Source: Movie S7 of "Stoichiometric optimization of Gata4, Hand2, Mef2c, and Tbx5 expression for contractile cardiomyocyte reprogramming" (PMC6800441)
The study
The authors put cardiac transcription factors into mouse embryonic fibroblasts with retroviruses. Single vectors carry Mef2c (M), Gata4 (G), Tbx5 (T) and Hand2 (H) linked by 2A peptides; changing the gene order changes the relative protein levels. They compare how far the cells go toward a cardiomyocyte-like state.

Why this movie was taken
It is part of the live functional comparison of the vectors. Wild-type mouse embryonic fibroblasts were transduced with the four-gene vector in the order M-G-T-H, kept in induction medium with TGF-β inhibitors (A-83-01 and SB431542), and filmed at day 18 after transduction with a 20X objective. Single greyscale panel of a dense culture in transmitted light (exact contrast method not stated); no fluorescent marker, so brightness reports cell outlines and texture only. No clock, frame interval or scale bar is given. The file has 342 frames but only about 92 are distinct, so many are repeats.

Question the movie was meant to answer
Do any cells in the field move or change shape, and if so where and with what timing?

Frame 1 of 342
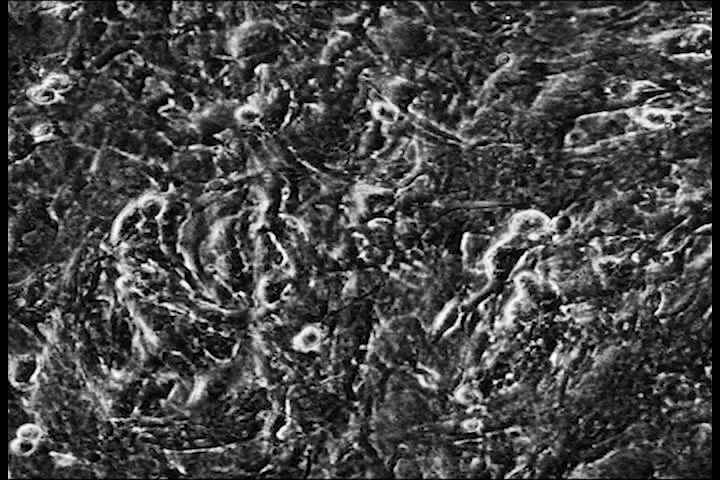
Eighteen days after transduction, these mouse embryonic fibroblasts have formed a crowded, uneven layer in which cells overlap and pack together with few open gaps. Elongated, fibroblast-like cells run in bundles and curve around one another in whorls. Thicker cells or ridges stand out with bright edges, including a bent, raised one beside a granular patch, and a few small rounded cells sit on top, probably loosely attached or dying.

The retroviral M-G-T-H vector makes Mef2c, Gata4, Tbx5 and Hand2 from one transcript. Together these factors can switch on cardiac genes for sarcomeres, ion channels and calcium handling, while A-83-01 and SB431542 block the TGF-β receptor signalling that otherwise maintains a contractile, matrix-secreting fibroblast program. In other reprogramming studies only some cells get far enough to beat: an action potential releases calcium from internal stores, calcium binds troponin, and sarcomeres shorten, tugging on whatever the cell is attached to.

The movie asks whether any cells here do that. Rhythmic, repeated shortening would point to a working contractile cycle; slow one-way displacement would suggest migration instead. A single still cannot show contraction, and without a marker, shape alone does not identify which cells are reprogrammed.

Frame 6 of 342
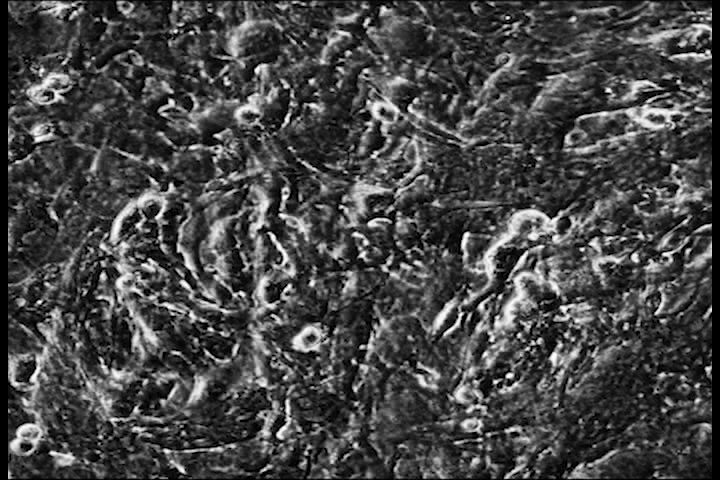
Two small groups of cells already twitch in this short interval, while most of the layer holds still. A slim, curved cell beside one small rounded cell shifts at frames 4–5, and so does the edge of a cell beside a second rounded cell; both are back in place by frame 6. The whorl and the granular patch show no comparable shift. The movement is a small fraction of a cell's width and lasts a single image of the recording, because each image is held for two to four file frames.

A shift that is over by the next image fits a brief shortening and recoil better than crawling, which would carry the edge onward. In a beating cell, calcium release would drive the shortening, and reuptake with the pull of stretched attachments would restore length. Nothing here reports calcium, though, and one excursion cannot show rhythm. That both sites move in the same image could mean coupling or chance. The still cells elsewhere may be between beats or may never beat.

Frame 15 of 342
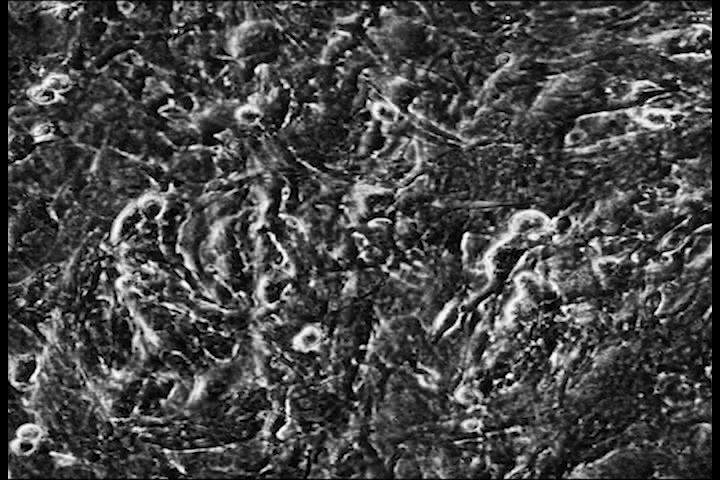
The cells around the granular patch and those of the whorl twitch in turn over this interval. At frames 10–11 the granules shift together with the limb of the arched cell that borders them, and by frame 12 they have returned. The whorl then moves as the interval ends: at frame 15 the group just inside its bright curved rim slides away from the rim, while the rim and the whorl's inner bundles barely move. The arched cell's crest keeps its place.

Granules and a neighbouring membrane moving together is what a shortening cell would do to whatever is attached to it, and the return within one image of the recording argues against migration. The patch is back at rest before the whorl shifts, so these two groups need not be firing together. Several cells could have their own pacemaking, or one signal could reach them with a delay. The granules may be passengers rather than part of the contracting cell.

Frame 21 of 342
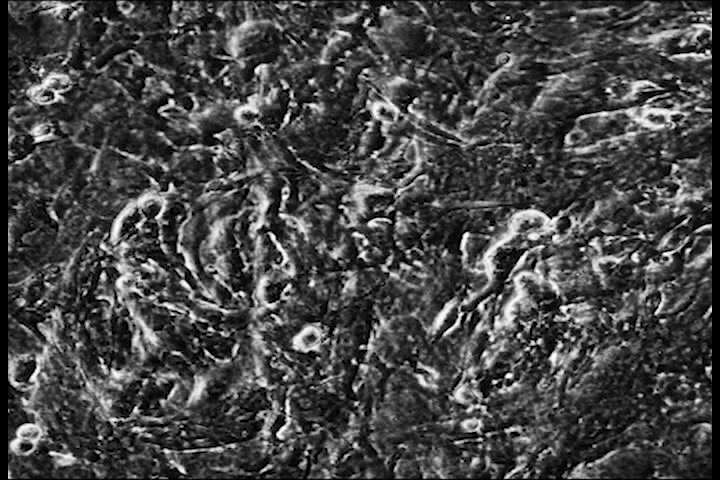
The twitches pass through three places within this interval. The whorl cells, displaced until frame 17, are back near rest by frame 19, just as the granules and the adjoining limb of the arched cell shift for a second time. By frame 21 the patch has returned, and now the slim cell beside the first small rounded cell and the cells at the patch's lower end are displaced. The line-tearing at frame 18 is two successive images interlaced, so it shows that cells differ between those images but does not measure their speed.

Repetition at the patch and at the slim cell makes a one-off slip of an attachment unlikely and favours repeated contraction with elastic recoil. The order whorl, patch, then patch edge could suggest a travelling signal, but one sequence is not enough, and independent beaters would also produce sequences by chance. The cells at the patch's lower end could be contracting themselves or being pulled by neighbours.

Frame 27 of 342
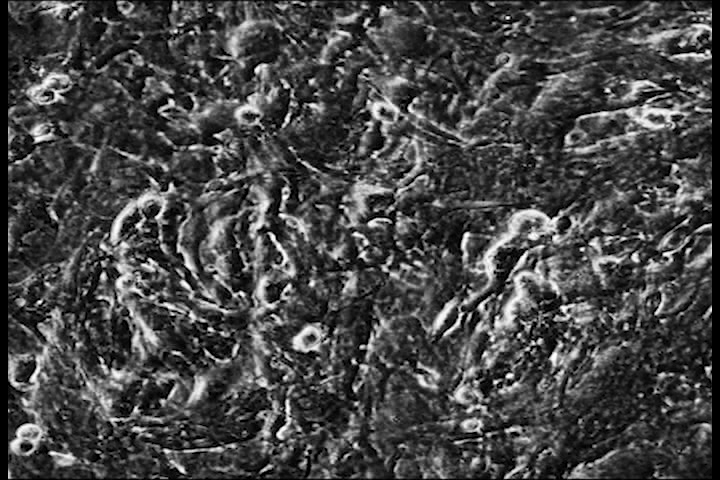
The twitching cells relax and the layer goes quiet. The slim cell beside the first small rounded cell and the cells at the patch's lower end, still displaced through frame 24, are back at their resting positions by frame 25. The patch and whorl, which had returned earlier, stay there, and through frame 27 no group shows a clear new shift.

Full return to the starting layout is what separates a contraction from a slipped attachment or a crawling cell, both of which would leave cells somewhere new. The pause is what beating cells would show between contractions, probably with calcium pumped back into its stores and the sarcomeres at rest, and stretched adhesions and matrix holding the resting length. The interval contains only about three distinct images, so it says little about how long the cells rest.

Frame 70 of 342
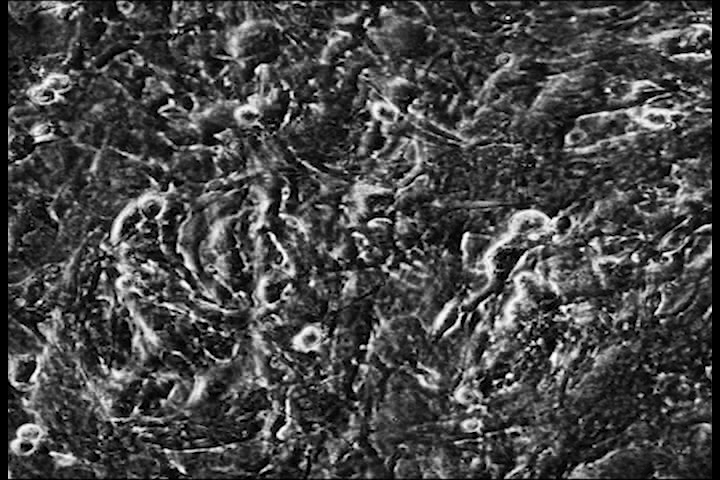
Several groups of cells twitch repeatedly over this longer interval, each on its own schedule. The whorl cells slide away from their curved rim at frames 36–39 and 42–44 and again at 60–62, returning each time. The edge beside the second rounded cell moves at frames 30–32, 51–54 and 70. The granular patch makes weaker shifts near 40 and 55–59, the cells at its lower end near 49–56, and the slim cell shifts clearly at 70. Cells at the edge of the layer beyond the whorl also move near frame 40. Bundles between these sites stay level.

Repeated, same-direction shifts that recover within one or two images fit contraction and elastic recoil, probably driven by calcium cycling in a few reprogrammed cells. Because the sites mostly move in different images, local pacemaking with weak or no coupling is more likely than one wave entraining the layer, although the two sites beside rounded cells coincide at 70, with the whorl just starting to move. The close pair of whorl shifts shows that its rhythm is uneven.

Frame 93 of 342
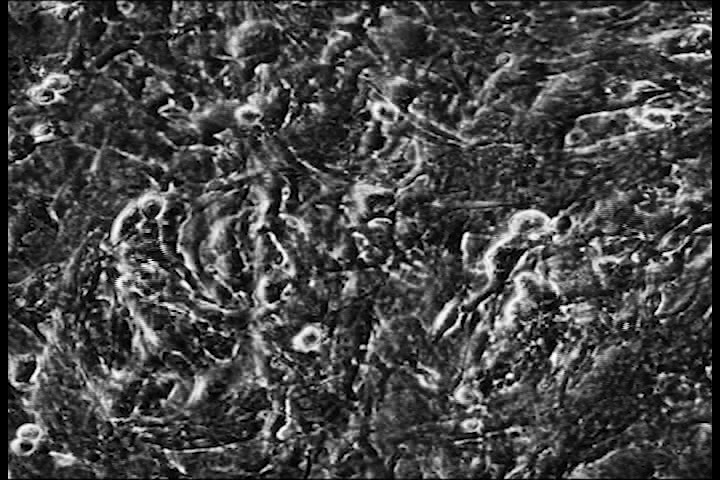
The same groups keep twitching and returning, still out of step with one another. The whorl cells, displaced until frame 74, are back by 75 and shift once more at 85–86. The edge beside the second rounded cell moves at frames 87–89, when the granular patch and the layer below it also shift weakly. Between these events, a short edge on the bent cell's flank and the cells at the layer's margin beyond the whorl move near 79–80, and the patch's lower end follows at about 81–84. By frame 90 most have returned, and the whorl is only beginning to move at 93.

Recurrence at fixed sites, with recovery each time, strengthens the case for contraction over migration. The whorl is back at rest when the patch and the second rounded cell's neighbour move, which weakens the idea of one action potential spreading through the layer by gap junctions. Mechanical pull remains plausible over short distances, for instance around the bent cell and the patch's lower end. Most of the layer stays still, consistent with patchy reprogramming.

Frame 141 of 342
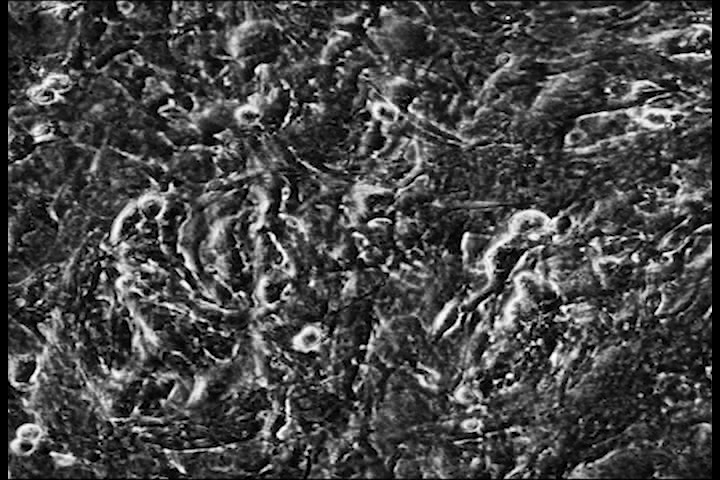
The whorl cells make another, longer excursion, and then the recording starts again. They begin to slide from their rim at frames 94–95, go further at 96–99 and are back by frame 100. Cells beyond the bent cell's tip also shift at 94–95. The slim cell beside the first rounded cell follows at 100–101, and from 102 to 107 the layer is quiet. From frame 109 the file repeats its opening images, so the whorl shift at 122–125 is the earlier one seen again.

The two-step excursion shows the shortening building over two successive images, with recovery by the next one, as a contraction limited by elastic attachments would. The slim cell moving just after the whorl relaxes could be a delayed signal or coincidence. Full return rules out a lasting contracture over these images. The repeated footage says nothing about later behaviour, so it cannot be counted as further beats or as further rest.

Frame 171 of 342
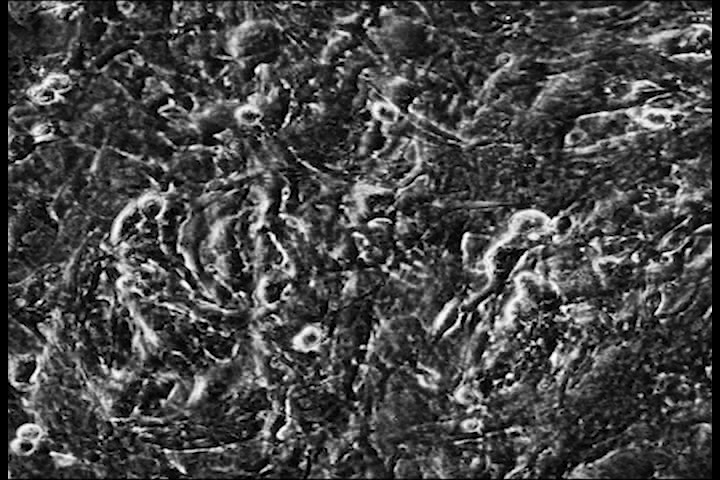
The whorl twitches three times in this interval, at frames 144–146, 150–151 and 167–170, but these are the same beats seen earlier, because the file is still replaying its first pass. The granular patch shifts weakly between them, and the edge beside the second rounded cell moves at frames 159–161. Each group returns to its resting layout.

The replay adds no beats, yet it shows the pattern clearly: two whorl shifts close together, then a longer rest. In a cell that sets its own pace, uneven spacing like this could come from immature pacemaker currents or irregular calcium release, though neither is visible. The unchanged resting layout cannot be taken as evidence that the cells stay undamaged over time, since these images were recorded no later than the ones already described.

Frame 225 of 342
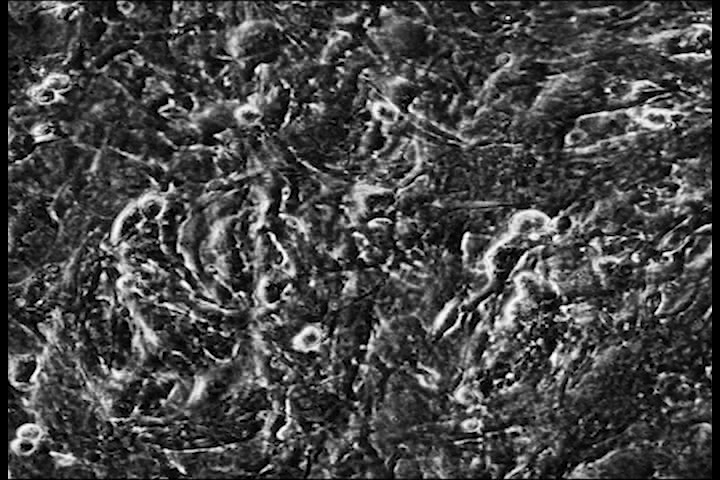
The last new images of the recording show the same groups still twitching. Up to frame 215 the file replays earlier footage. Then the edge beside the second rounded cell shifts at frames 216–217 and is back by 219, when the cells at the patch's lower end move slightly. At frames 222–224 the whorl cells make their largest excursion from the rim, and the granular patch shifts weakly in the same image. By frame 225 both are back at rest.

The whorl and patch therefore do coincide here, but in most earlier beats they moved in different images, so this is more likely chance overlap of separate rhythms than firm coupling. The recovery by the next image again fits brief contraction and recoil. The larger whorl shift may mean a stronger contraction, more cells recruited, or simply an image caught nearer peak shortening, and images this sparse cannot separate these.

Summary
By day 18, several separate groups of cells in this M-G-T-H-transduced layer twitch repeatedly while most of the layer stays still. The likely cycle is that an action potential triggers calcium release, sarcomeres shorten, and calcium reuptake with elastic recoil restores resting length; neither calcium nor sarcomeres are visible here. In other GHMT-reprogrammed cells, blocking L-type calcium channels slows the calcium transients (PMC4579788), which supports such a cycle.

The file holds only about 40 distinct images, shown in three passes: frames 1–107 (cut short), 109–225 and 226–342. The whorl cells slide away from their curved rim and return eight times in those images: at frames 15–17, 36–39, 42–44, 60–62, 70–74, 85–86, 94–99 and 222–224. The edge beside the second rounded cell moves clearly six times, at about 4, 30, 51, 70, 87 and 216. The slim cell beside the first rounded cell moves clearly at 4, 21, 70 and 100. The granular patch shifts at 10 and 19, and more weakly near 40, 55–59, 87 and 222. Each group returns to its resting position, with no lasting displacement or contracture.

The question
Yes. Cells in the whorl, at the granular patch and its lower end, and beside two small rounded cells make small, quick, reversible movements; a few other cells move less often. Where they move is clear. Timing is known only in recorded images: whorl shifts last one or two images and come about 2–7 images apart, and the edge beside the second rounded cell moves about every 6–9 images. Without a frame interval these cannot become beats per minute, and the images from frame 226 on are repeats of earlier ones. The authors list the movie as showing spontaneously beating cells, and the movement fits that. It cannot by itself show which cells are reprogrammed or exclude other contractile cells in the embryonic culture, because there is no marker, and none of the paper's movies is listed as an untransduced control.

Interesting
First, the sites keep separate time. Movement in the whorl, the patch and the cells beside the rounded ones is not significantly correlated, and shared images, such as 4, 70 and 222, are no more common than chance would give. This suggests independent pacemaking in islands with weak electrical coupling. My confidence is moderate, since about 40 images are few and short delays would be missed. Elsewhere, fibroblasts between two cardiomyocyte networks can carry signals slowly, and the networks' synchrony sometimes lapses (PMC3123623). Fast two-site calcium imaging, with and without a gap-junction blocker, would test this.

Second, rhythms differ in regularity. The whorl has a close pair at frames 36–44 and then longer gaps, while the edge beside the second rounded cell is steadier. Immature pacemaking or unstable calcium release could explain the whorl, or its shifts could come from two neighbouring cells. My confidence is low. Timestamped voltage or calcium imaging of single cells would help.

Third, only patches move although the whole culture was exposed to the vector. In earlier work, many cells expressing the factors made sarcomeric proteins, but far fewer organised sarcomeres and contracted; adding Hand2 raised the number contracting about eight-fold (PMC6482135). Still cells here may therefore be partly reprogrammed, or not transduced. Staining the same field for α-actinin and the factors after filming would distinguish these.

